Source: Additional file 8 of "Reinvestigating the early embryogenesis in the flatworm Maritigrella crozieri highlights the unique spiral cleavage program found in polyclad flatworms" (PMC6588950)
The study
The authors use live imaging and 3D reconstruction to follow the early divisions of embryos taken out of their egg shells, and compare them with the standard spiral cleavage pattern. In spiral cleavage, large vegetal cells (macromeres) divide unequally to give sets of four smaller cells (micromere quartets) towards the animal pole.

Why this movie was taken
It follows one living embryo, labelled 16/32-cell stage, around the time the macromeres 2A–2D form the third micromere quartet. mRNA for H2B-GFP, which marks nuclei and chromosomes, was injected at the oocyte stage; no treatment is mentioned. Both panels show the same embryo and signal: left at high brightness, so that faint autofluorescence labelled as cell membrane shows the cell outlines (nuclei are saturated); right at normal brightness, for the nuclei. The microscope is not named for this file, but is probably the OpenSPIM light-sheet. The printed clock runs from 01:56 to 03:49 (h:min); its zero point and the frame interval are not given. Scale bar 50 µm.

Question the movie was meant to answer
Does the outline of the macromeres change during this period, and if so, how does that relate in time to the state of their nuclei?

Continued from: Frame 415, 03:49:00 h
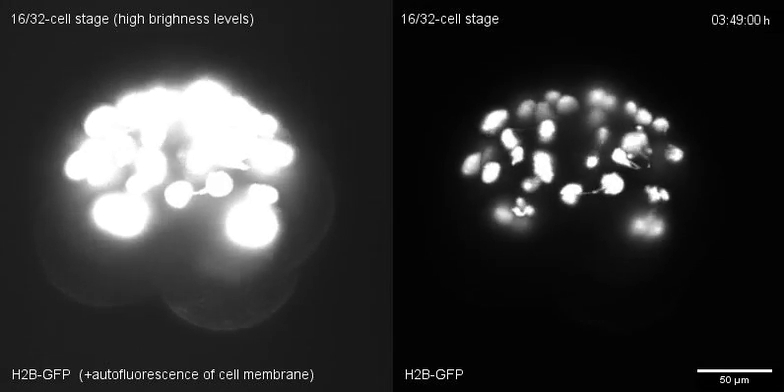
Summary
In spiral cleavage, each yolky macromere holds its spindle toward the animal side, so it can bud off a small micromere and keep most of the yolk. Here H2B-GFP shows that division starting unevenly across the embryo. The right macromere's nuclear envelope breaks down by about 02:01:40, and its left neighbour had probably entered mitosis earlier. A third large cell follows near 02:06:40. Micromeres enter mitosis from about 02:20 to 03:04. Both main macromeres spend nearly an hour gathering chromosomes, form plate-like bars around 02:46, and begin separating them at about 02:53–02:58, the left first, sending one set toward the animal cap. The left macromere turns faintly angular as it does so; the right one swells into a shoulder from about 02:59, which is flat by 03:11–03:15. The cytoplasmic haze then dims, the right macromere's vegetal set swells and brightens, and the cell rounds up around 03:27–03:35. Meanwhile micromeres divide at different times; the wedged one enters anaphase between 03:15 and 03:21. By 03:49 many micromeres are rebuilding nuclei, while the macromeres' animal chromatin remains in separate lumps. No third-quartet furrow is visible.

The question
Yes for two macromeres, and in both the change is timed to anaphase. The right one stays rounded through chromosome alignment (02:01:40–02:46). Its flank draws in slightly from about 02:50, before its chromosomes visibly part. The notch beside it then deepens from about 6 to 9 µm between 02:57 and 03:02 as the chromosomes separate, and the shoulder that the authors label a protrusion bulges out (02:59–03:03). It flattens from 03:04, with the notch down to 3 µm by 03:15 while chromatin is still bridged, and the cell becomes round only later (03:27–03:35), as its vegetal nucleus re-forms. The left macromere changes less: its vegetal surface departs from a circular arc by 1–2 µm from about 02:51–02:57 and recovers by about 03:13, spanning its own anaphase. The remaining macromeres cannot be judged. Embryo rotation or movement of neighbours could contribute, especially at the notch, and the cause is not shown.

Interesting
1. The right macromere takes about 55 minutes from envelope breakdown to anaphase, versus roughly 34–41 in the wedged and inner right micromeres. Large yolky cells may capture chromosomes slowly, or imaging may delay them. I am fairly sure of the durations, unsure of the cause. Labelling microtubules, lowering light dose and inhibiting the spindle checkpoint would test this.

2. Several cells keep chromatin bridges, including the wedged micromere from 03:21 to the end. They could reflect incomplete chromosome resolution, normal in these fast cycles or caused by H2B-GFP or light damage. The bridges are clear, their cause is not. Fixed, uninjected embryos stained for DNA would tell.

3. The two sister sets of a macromere seem to re-form nuclei differently. The right one's vegetal set swells and brightens several-fold from about 03:21, while its animal set, like the left macromere's globules (possibly karyomeres), stays in separate lumps to 03:49. Uptake of histone from the large yolky cytoplasm could explain this, and the haze there dims at the same time. My confidence is moderate, because defocus contributes. A nuclear-envelope marker and longer three-dimensional imaging would test it.

